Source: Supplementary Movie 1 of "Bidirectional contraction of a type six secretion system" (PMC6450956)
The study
The type six secretion system (T6SS) is a phage tail-like machine that bacteria use to deliver proteins to neighbouring cells. An inner tube is wrapped in a contractile sheath, and the end where assembly starts (proximal end) sits on a baseplate at the cell envelope. The authors study the T6SS-1 of enteroaggregative E. coli (EAEC) by live fluorescence imaging and electron cryotomography.

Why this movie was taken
It is the basic description of sheath behaviour, shown as a typical field of view. EAEC 17-2 cells carry the sheath protein TssB1 fused to sfGFP at its chromosomal locus (greyscale; bright signal is labelled sheath, faint haze is cytoplasmic sfGFP that fills the cell). Cells were grown in M9 minimal medium with glycerol, placed on an agar pad and imaged by spinning-disk confocal microscopy with a 100x objective. Single panel; one frame every 3 s, 200 frames, clock 00:00 to 09:57 (min:s). Scale bar 2 µm. Arrowheads added by the authors point to selected events.

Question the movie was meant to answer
How do individual T6SS sheaths behave over time in living EAEC cells, and do they all behave the same way?

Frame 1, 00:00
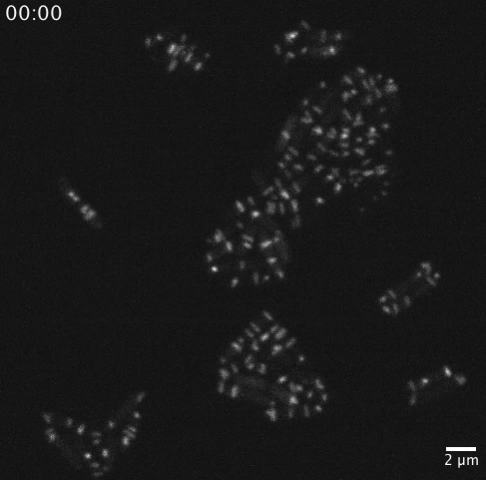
Each EAEC cell builds T6SS-1 machines by polymerising TssB/TssC sheath around an Hcp tube, starting from a baseplate docked on a membrane complex in the envelope. From other work, the extended sheath stores energy as it grows across the cytoplasm. When triggered, it contracts to roughly half its length within milliseconds, driving the tube and its VgrG spike outward. The ATPase ClpV then dismantles the contracted sheath so its subunits can be reused. With a frame every 3 s, growth and disassembly can be followed, but contraction should appear as a jump between frames. The experiment asks whether every sheath follows this cycle.

The population is already heavily armed: most cells, whether clustered or isolated, hold several TssB1-sfGFP structures at once. Many are rods somewhat under 1 µm long, and many appear to lie across the cell's short axis, as expected if sheaths grow from one side of the envelope toward the other. Faint cytoplasmic haze marks unassembled TssB1, so much of the visible sheath protein seems to be polymerised. The shorter, brighter foci could be contracted sheaths, but young sheaths, overlapping sheaths or sheaths seen end-on could look similar, so a single frame cannot assign states.

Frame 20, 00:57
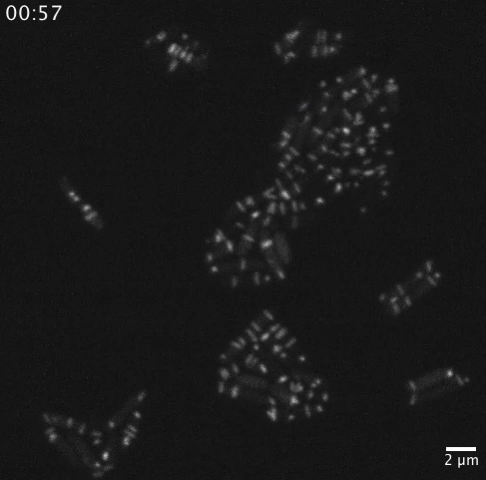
Individual EAEC cells are remodelling their sheaths on their own schedules, while many machines simply hold. Numerous TssB1 rods, including rows in the lower cluster, keep their position and approximate length for nearly a minute, so finished sheaths can evidently wait extended rather than fire immediately. In other work on EAEC, TagA at the far end stops polymerisation and holds the extended sheath, which would fit but is not tested here.

Elsewhere, subunits appear to move between polymer and cytoplasm. In the isolated lower-right pair, a focus fades away while its cell's haze rises, probably through ClpV-driven disassembly after contraction. A cell at the edge of the middle cluster likewise becomes more evenly filled. In the uppermost pair, diffuse signal instead resolves into side-by-side rods, suggesting assembly from the free pool. Some compact bright foci persist throughout, so brightness alone does not mark a sheath about to be dismantled. No contraction can be assigned confidently to a particular sheath at this sampling.

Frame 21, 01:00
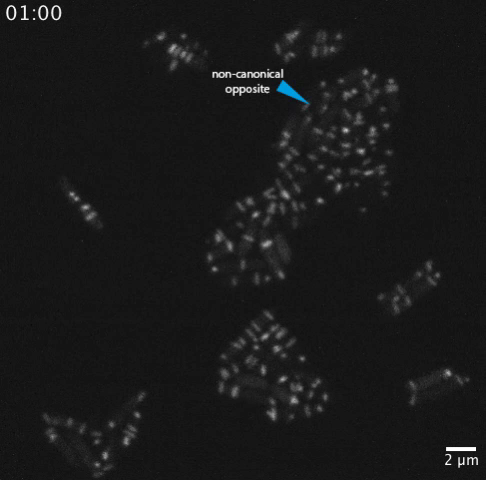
At the outer edge of the large cluster, an EAEC cell seems to be finishing off spent sheaths. The authors' first arrowhead, "non-canonical opposite", points to a place with no distinct extended sheath. The small TssB1 structures around its tip have been losing signal over the past 10–15 s and are fainter again now, while haze fills the cells between them. That gradual loss fits contracted sheaths being dismantled, probably by ClpV. Nothing near the tip becomes suddenly compact or bright, so no firing is seen here, though the arrowhead partly hides one remnant.

"Opposite" presumably means contraction toward the distal end instead of the baseplate. That sheath would have to let go of its baseplate while its far end stayed anchored, perhaps through TagA at the opposite membrane. It would qualify the opening note's picture of contraction always driving the tube outward; whether such a shot delivers anything is unknown. The label may therefore mark a site to watch, not an event in this frame.

Most sheaths elsewhere in the cluster hold their positions and lengths over these 3 s.

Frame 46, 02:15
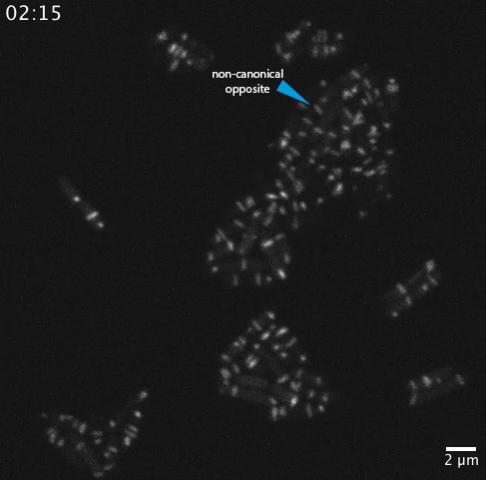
The EAEC cell at the "opposite" arrowhead empties and then builds a new sheath, so the arrowhead was evidently placed ahead of this machine. The last TssB1 remnants beside the tip dissolve into haze by about 01:24. From 01:27 a focus appears on the side of the cell facing the cluster interior and lengthens toward the arrow tip, stopping at roughly 0.6 µm around 02:03–02:15. Growth from one side to the other over about half a minute fits polymerisation from a baseplate on the inner side, which sets this sheath's polarity.

Released TssB1 is reused elsewhere too. The evenly filled cell at the edge of the middle cluster grows rods near its upper end and along its side from about 01:36, and its haze falls. In the lower-right pair, the hazy upper cell loses its bright end focus while a new sheath forms farther along the cell and brightens through 01:51.

Free subunits alone do not guarantee a sheath: one cell in the lower cluster stays diffuse throughout, probably because it lacks a ready baseplate, though its pool could also be too small. In the pair right of the clusters, a rod becomes a compact focus by 01:36 and persists, dimming, to 02:15, consistent with contraction and slow disassembly. Many other rods still hold.

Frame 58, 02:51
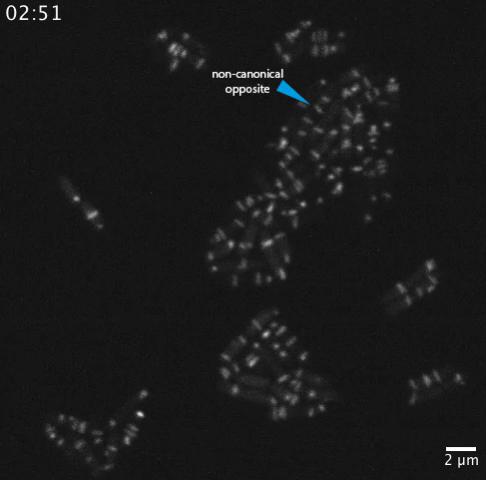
Individual EAEC cells are running the sheath cycle out of phase, some dismantling sheaths while others rebuild. At the tip of the lower cluster, a bright TssB1 focus fades over roughly 20–30 s and leaves its cell hazier. The compact end focus in the pair right of the clusters is gone by about 02:33. Both foci had been rods before they turned compact, within a frame or two, at about 02:15 and 01:33. Sudden compaction followed by gradual loss fits contraction and then ClpV-driven disassembly.

Assembly continues elsewhere: a hazy cell in the uppermost-left group gains a rod, a new sheath forms in the lower-right pair's upper cell, and a diffuse cell in the lower-left group resolves into rods as its haze falls.

In that group's outer arm, one sheath becomes a markedly brighter, compact focus by 02:39 and stays so, probably because contraction packed its subunits together, though tilting could contribute. Its neighbours hold, again pointing to firing machine by machine. The long-diffuse cell in the lower cluster still builds nothing obvious.

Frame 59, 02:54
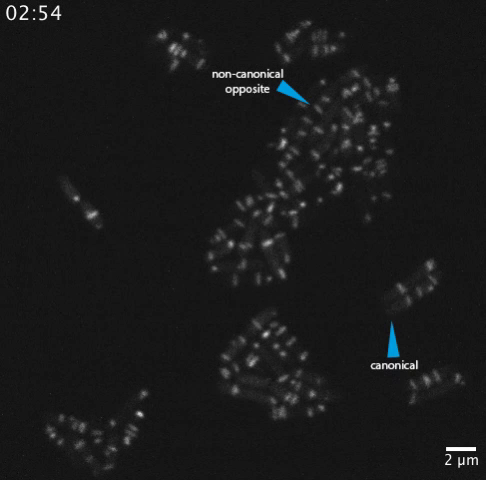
The EAEC cell at the canonical arrowhead may be about to start a new sheath, but none has visibly formed. The tip points to the hazy lower end of the pair right of the clusters, which contains diffuse TssB1 but no distinct rod or focus. Subunits are therefore available, some perhaps from the end focus that disappeared earlier in this pair. "Canonical" presumably means the sheath will grow from a baseplate and later contract back toward it, leaving the compact product on the envelope where assembly began. Neither step is visible here.

A label on an empty site fits the pattern of the first arrowhead, which also appeared before its sheath was built. That "opposite" sheath is now a finished rod and has kept its length since about 02:15, so it is waiting extended.

Neighbouring sheaths in the pair mostly keep their positions and lengths, as do most elsewhere, consistent with stable holding over 3 s.

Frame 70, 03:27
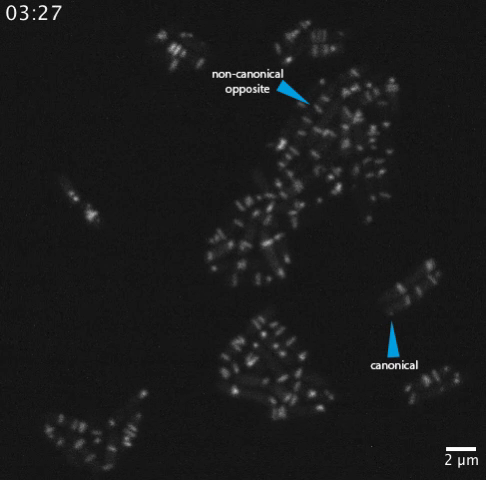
The EAEC cell at the canonical arrowhead now seems to be starting its sheath: a faint TssB1 focus appears beside the arrow tip at 03:27, where there was only haze at 02:54. It sits at the cell's edge, as expected for polymerisation beginning on an envelope baseplate. This supports the idea that the authors mark sites in advance.

In the lower-left group's outer arm, the compact focus that brightened around 02:39 is steadily dismantled over about 30 s. That loss strengthens the contraction reading over tilting, with ClpV probably extracting subunits. A bright focus near the top of the lower cluster also dims after about 03:06.

Elsewhere free subunits re-enter polymer. The hazy cell at that cluster's tip shows side-by-side rods by about 03:12 as its haze falls, and the hazy lower cell of the lower-right pair gains small foci. The long-diffuse cell may have a first focus at one end, though a neighbour could own it. The non-canonical sheath still holds.

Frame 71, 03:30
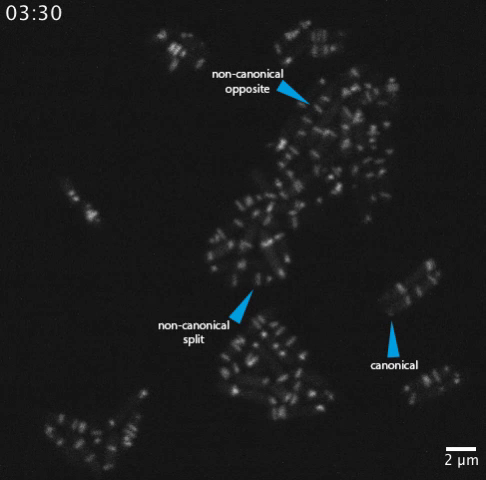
Most EAEC sheaths hold over these 3 s, but the authors now single out a third kind of behaviour, "non-canonical split". The arrowhead points to the lower edge of the middle cluster, where the nearest TssB1 rod keeps its length and position and remains in one piece. If this is the marked sheath, it is still extended; alternatively, the label may mark a site where a sheath will form, as the two earlier labels did.

"Split" presumably means that the sheath will break along its length and each part contract toward its own end. That would require both ends to stay anchored, the baseplate at one side and perhaps TagA at the other, so that contraction tears the polymer between them. Whether such a break could still propel the tube is unclear.

Elsewhere in the middle cluster, the brightest rod abruptly becomes brighter toward one end and two-lobed. One of several overlapping sheaths may have contracted there, though a slight tilt could look alike. The faint focus at the canonical site persists without brightening, so its assembly remains tentative.

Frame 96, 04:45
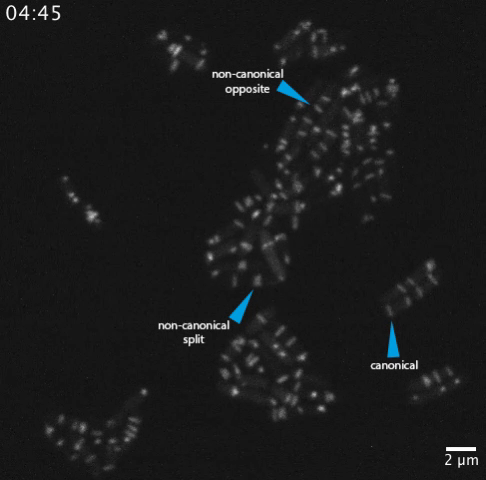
The EAEC cell at the canonical arrowhead has now built its sheath, which confirms the tentative start at 03:27. The TssB1 focus on the envelope lengthens into a distinct rod between about 03:42 and 04:09, roughly doubling its apparent length to 0.6–0.7 µm, then holds to 04:45. Growth over roughly half a minute followed by a stop fits polymerisation until the tip nears the opposite membrane. TagA may hold the extended sheath, but is not seen here.

At the "split" arrowhead, a second structure forms beside the older rod. A foot appears next to its lower end from about 03:36 and thickens until the two overlap as one broad, brighter body. This is probably a new sheath growing alongside, again at a site labelled in advance.

Other cells spend their sheaths. In the middle cluster, the cell next to the one that rebuilt rods earlier empties: its lower end sheath turns compact and bright by 03:54, fades by 04:45, and its haze rises. The neighbour that rebuilt keeps its rods. At the tip of the lower-left group's arm, a focus brightens by 04:21, then dims by 04:45 as its cell becomes hazier, probably contraction followed by ClpV-driven disassembly. The "opposite" sheath still holds.

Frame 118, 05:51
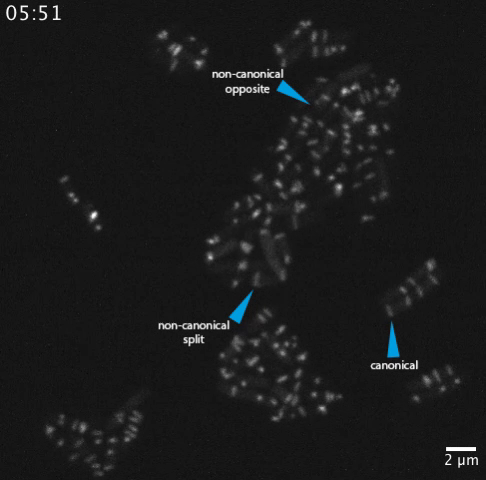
The EAEC sheath at the "opposite" arrowhead fires. It is still a full-length rod at 04:51, and by 04:54 it is a compact TssB1 focus about half as long and half again as bright. The focus sits at the outer end, near the arrow tip, which growth reached last, and the inner end where assembly began is empty. This sheath therefore collapsed away from where it started, which supports the authors' label. The focus dims from about 05:12 and is almost gone by 05:51, as expected for ClpV-driven disassembly.

At the "split" arrowhead, the older companion rod appears to be the one spent. From about 05:00 a bright focus forms at its upper end with a fainter foot at the lower end, and both fade by about 05:48. They leave a single rod of ordinary brightness, probably the sheath that grew alongside earlier, intact. The canonical sheath also holds.

The cycle continues unsynchronised elsewhere. Where the large and middle clusters meet, a rod becomes compact and bright by 04:57 and dims by about 05:40. A focus at the large cluster's upper edge fades as its cell becomes hazy. In the isolated left-hand group, one sheath abruptly becomes bright and compact by 05:39, probably by contracting. The focus at the lower-left arm's tip is gone, supporting its disassembly.

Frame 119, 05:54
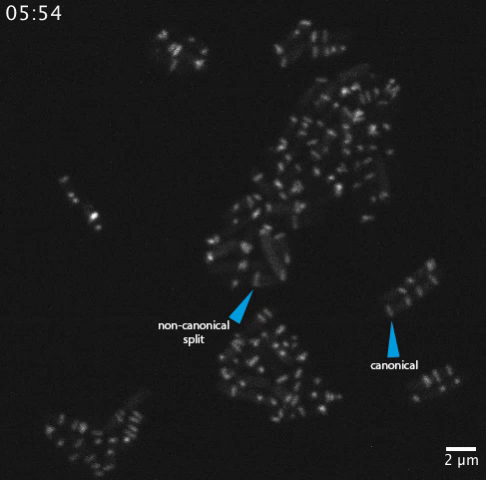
The EAEC cell that owned the "opposite" sheath has now finished with that machine. The authors remove its arrowhead, and the uncovered cell edge shows only faint TssB1 haze, with no rod or compact focus. This fits complete disassembly, with ClpV probably returning the subunits to the soluble pool, and shows that the arrowhead followed one sheath from before its assembly to its loss.

In the middle cluster, another sheath probably fires within these 3 s. A rod that had held for about a minute, and looked shorter and brighter at 05:51, is gone. A bright, compact focus stands less than half a micrometre from where it lay, beside a smaller structure at the upper end of a hazy cell. Signal leaving one place and appearing in the next within a single frame fits contraction much better than new assembly.

Most other machines hold. The canonical sheath stays extended, now well over a minute after it stopped growing, so completion alone does not trigger firing. The rod at the "split" site is still extended in one piece.

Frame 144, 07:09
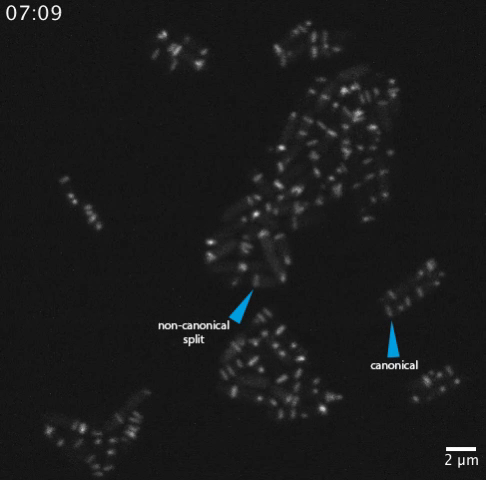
EAEC cells keep recycling sheath protein, and one isolated cell shows most of the loop. In the left-hand group, the compact TssB1 focus that appeared around 05:39 dims over roughly a minute, and by 07:09 a row of smaller structures occupies its place. That supports my contraction reading, with ClpV-driven disassembly probably feeding new assembly nearby. In the middle cluster, the focus that appeared at 05:54 likewise fades by about 06:50.

New foci become abruptly bright and compact by 06:57, one at the large cluster's outer edge and one in the middle cluster, probably by contracting. Other cells empty: rods at the middle cluster's upper edge and in the lower-left group give way to haze. Within the large cluster, a sheath lengthens from about 06:30 to 06:57, although two sheaths lying end to end could look similar.

The canonical sheath still holds while another rod appears nearby in its pair. The "split" sheath also holds as a single rod of steady length and brightness, so here too an assembled machine waits extended for minutes.

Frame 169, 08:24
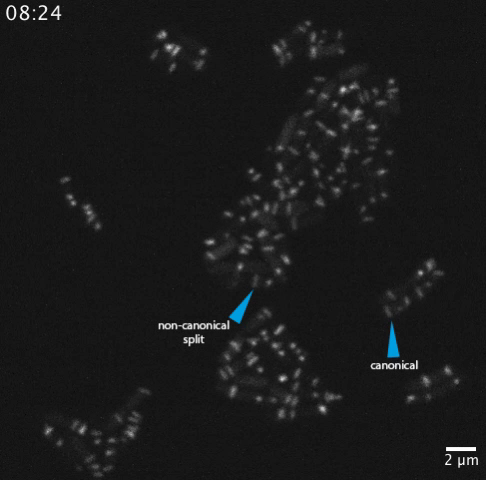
EAEC cells complete more turns of the assembly, contraction and disassembly cycle, and two of my contraction calls gain support. The compact TssB1 focus at the large cluster's outer edge dims steadily over about a minute while haze rises in the adjoining cell, as expected if ClpV returns its subunits to the cytoplasm. The bright focus in the middle cluster also dims from about 07:45.

Two hazy cells in the middle cluster rebuild: one at its upper edge gains foci from about 07:48, and a long cell resolves into rods as its haze falls. Conversely, a cell in the uppermost right group loses distinct rods to haze by 08:12, and the cell at the lower cluster's tip begins to empty.

By 08:12, one lower-cluster sheath has become compact and bright, probably by contracting, as may another in the canonical pair. The canonical sheath itself still holds, and so does the "split" sheath, still a single extended rod. The long-diffuse cell stays diffuse, so available subunits are not enough for assembly.

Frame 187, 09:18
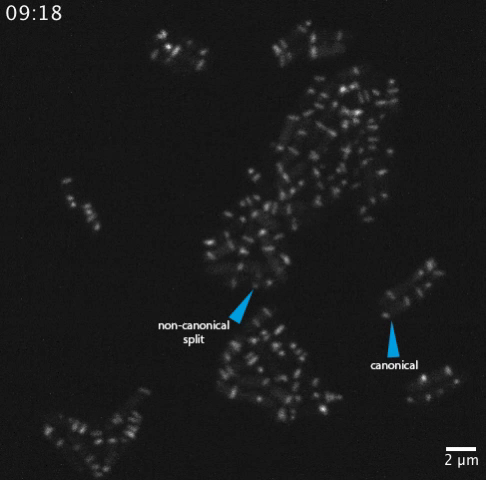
Two marked EAEC sheaths fire in the same 3 s, and they behave differently. The canonical sheath has waited extended for more than four minutes. It is a full-length rod at 08:48, and by 08:51 it is a compact TssB1 focus at the cell's lower edge, close to where assembly began at 03:27. That fits contraction toward the baseplate. The focus brightens to 09:00 and has dimmed only partly by 09:18.

The "split" sheath is also one rod at 08:48, but at 08:51 it is two compact spots about half a micrometre apart, one at each end, with the middle almost at haze level. Both are brighter than the rod was, as expected if the sheath broke and each part contracted toward its own end. They dim together by 09:18. The two machines lie in separate groups, so their timing is probably coincidence.

The bright lower-cluster focus disappears within about 30 s, supporting its contraction reading. Another becomes compact and bright in the lower-right pair by 09:09. Meanwhile, hazy cells at the large cluster's upper tip and left edge, and in the middle cluster, build new sheaths, so firing and rearming remain unsynchronised.

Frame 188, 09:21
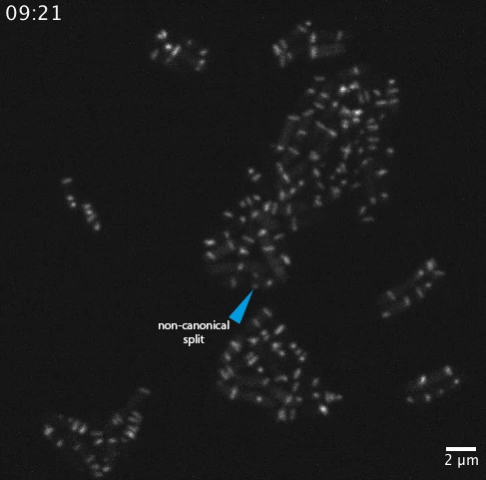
The EAEC cell that fired the canonical sheath is still dismantling it, although the authors now remove the arrowhead. A compact TssB1 focus remains at the cell's lower end, continuous in every frame with the one that appeared at 08:51, and dimmer than at its brightest around 09:00. It looks slightly elongated here and has shifted a little along the cell edge, which a contracted sheath only loosely held at one end could do. The rest of that cell end shows only haze, so the pool is probably being refilled by ClpV.

At the "split" site, the two TssB1 spots have dimmed clearly since 09:15 but stay a little over half a micrometre apart, with haze between them. Both pieces of the broken sheath are therefore being lost together, each at its own end, as expected if both are contracted and open to disassembly.

Most other sheaths hold over this interval.

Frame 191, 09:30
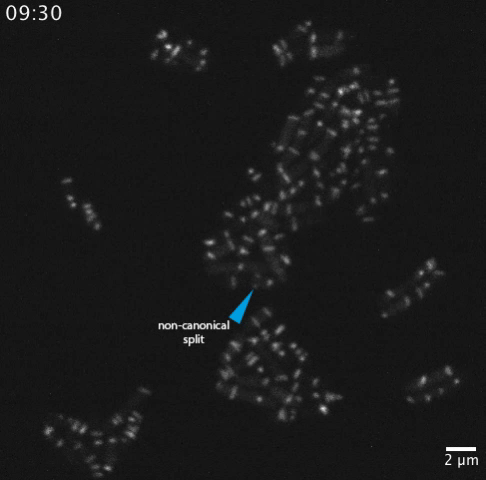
In the large cluster, an EAEC machine appears to fire, and this time the change can be followed. A long TssB1 structure of about 1.5 µm spans what looks like more than one cell width at 09:21. By 09:24 a gap opens in it, and by 09:30 its upper part is a compact, brighter focus, while the lower part remains a short rod. Two sheaths lying end to end in adjoining cells, with only the upper one contracting, would explain why the lower part stays rod-like. A single long sheath that broke could also leave a gap, but both pieces should then be compact. The gap opens within one frame, as expected for fast contraction, although the upper part becomes fully compact only over the next two frames, perhaps because a slight tilt or focus change contributes.

At the "split" site the two faint spots dim further toward the haze, consistent with continuing disassembly. Most other sheaths hold.

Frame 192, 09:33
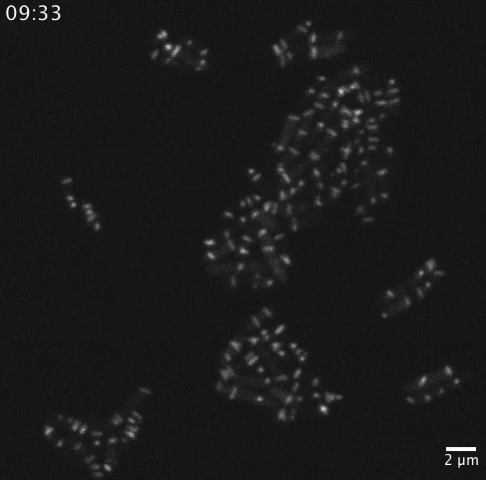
The EAEC cell that held the "split" sheath has nearly finished with it: the authors remove the last arrowhead, while the canonical remnant, unmarked since 09:21, is still fading. Two very faint TssB1 spots remain in the haze at the cell edge, still separated by a little over half a micrometre. They descend from the two compact spots that replaced the single rod at 08:51, and are now in the last stage of disassembly, probably by ClpV. That both pieces stay at their own ends throughout fits anchoring at both sides of the cell. The brighter focus beside them was there before the break and belongs to another sheath.

In the lower cluster, one short TssB1 structure looks more compact and slightly shifted. It may have contracted, but several sheaths look sharper in this frame, so a focus change could explain it. Most other machines hold extended, including the rows in the lower cluster.

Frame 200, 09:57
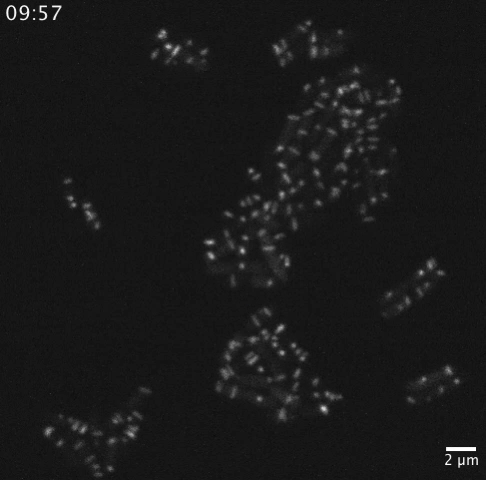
EAEC cells are still cycling machines independently as the movie ends, with firing, dismantling and rebuilding happening side by side. In the lower-right pair, the TssB1 focus that became compact around 09:09 dims while haze stays high around it, which supports contraction followed by ClpV-driven disassembly. In the uppermost right group, the cell that had emptied into haze gains small foci along one side, probably new sheaths drawing on recycled subunits. In the middle cluster, one rod becomes a compact, bright focus by about 09:45, probably by contracting.

At the canonical site, the contracted remnant fades almost to haze level, about a minute after it fired. The two "split" spots have also merged into haze on a similar schedule. Dismantling therefore seems to take about as long whether a sheath contracted in one piece or two.

Many rods still hold extended. Sheaths therefore differ in waiting time and in where they contract: back to the start, to the far end, or to both. What sets either remains unseen here.

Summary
EAEC cells polymerise TssB1-containing sheath from baseplates on the envelope, store it extended, contract it and recycle its subunits. ClpV, known from other work, probably does the dismantling. At 00:00 most cells already held several sheaths. Individual machines then cycled out of phase. Cells lost rods or foci as their haze rose, and others rebuilt rods as haze fell, as in the middle cluster from 01:36 and again after 07:48.

All three marked sheaths were probably labelled before they were built. The "opposite" sheath grew from 01:27 to about 02:10, waited until 04:51, was compact by 04:54 and had vanished by 05:51. The canonical sheath appeared at 03:27, was complete by about 04:09, waited more than four minutes, fired between 08:48 and 08:51 and had almost faded by 09:57. The "split" sheath probably grew from about 03:36 beside an older rod, outlasted it, and became two spots in the same interval, 08:48–08:51. These merged into haze by about 09:50. At the end many rods still held extended, and cells were still firing, dismantling and rebuilding.

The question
Sheaths share a cycle of growth, waiting, contraction and disassembly, but do not all behave the same way. They differ in waiting time and in direction. The canonical sheath contracted to the end where it began. The "opposite" sheath grew from the inner side of its cell (01:27) and collapsed to the outer end it reached last (04:54). The "split" sheath was replaced within one frame by two compact spots about half a micrometre apart, one at each end. Each change happened within one 3 s frame and halved the apparent length or opened a gap, which fits contraction better than tilting. In the paper's non-contractile TssB1 mutant movie, the sheath pattern stays almost unchanged for over 13 minutes, so the turnover seen here depends on contraction. The motion itself is too fast to follow at 3 s. How common each mode is cannot be judged from one field, and baseplates and TagA are not labelled, so anchoring at either end is inferred.

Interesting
Some cells lose most of their sheaths within a few minutes while neighbours keep theirs. The lower end of the canonical pair held several sheaths at 00:00 but was mostly haze by 02:51. Machines in one cell may be coupled, perhaps by envelope stress or ClpV activity. I am moderately sure of the emptying, unsure of coupling. Automated tracking could test whether losses cluster within cells beyond chance.

One lower-cluster cell stays largely diffuse for ten minutes despite visible free TssB1. Baseplates or membrane complexes may limit assembly. I am fairly sure of the observation, though faint sheaths could be missed. Co-labelling TssK or TssM would test this.

A sheath held at both ends could fire either way. If TagA anchors the far end, as other work suggests for E. coli (PMC6745524), removing it should abolish opposite and split contractions. I am fairly confident of the directions seen, less so of the cause.

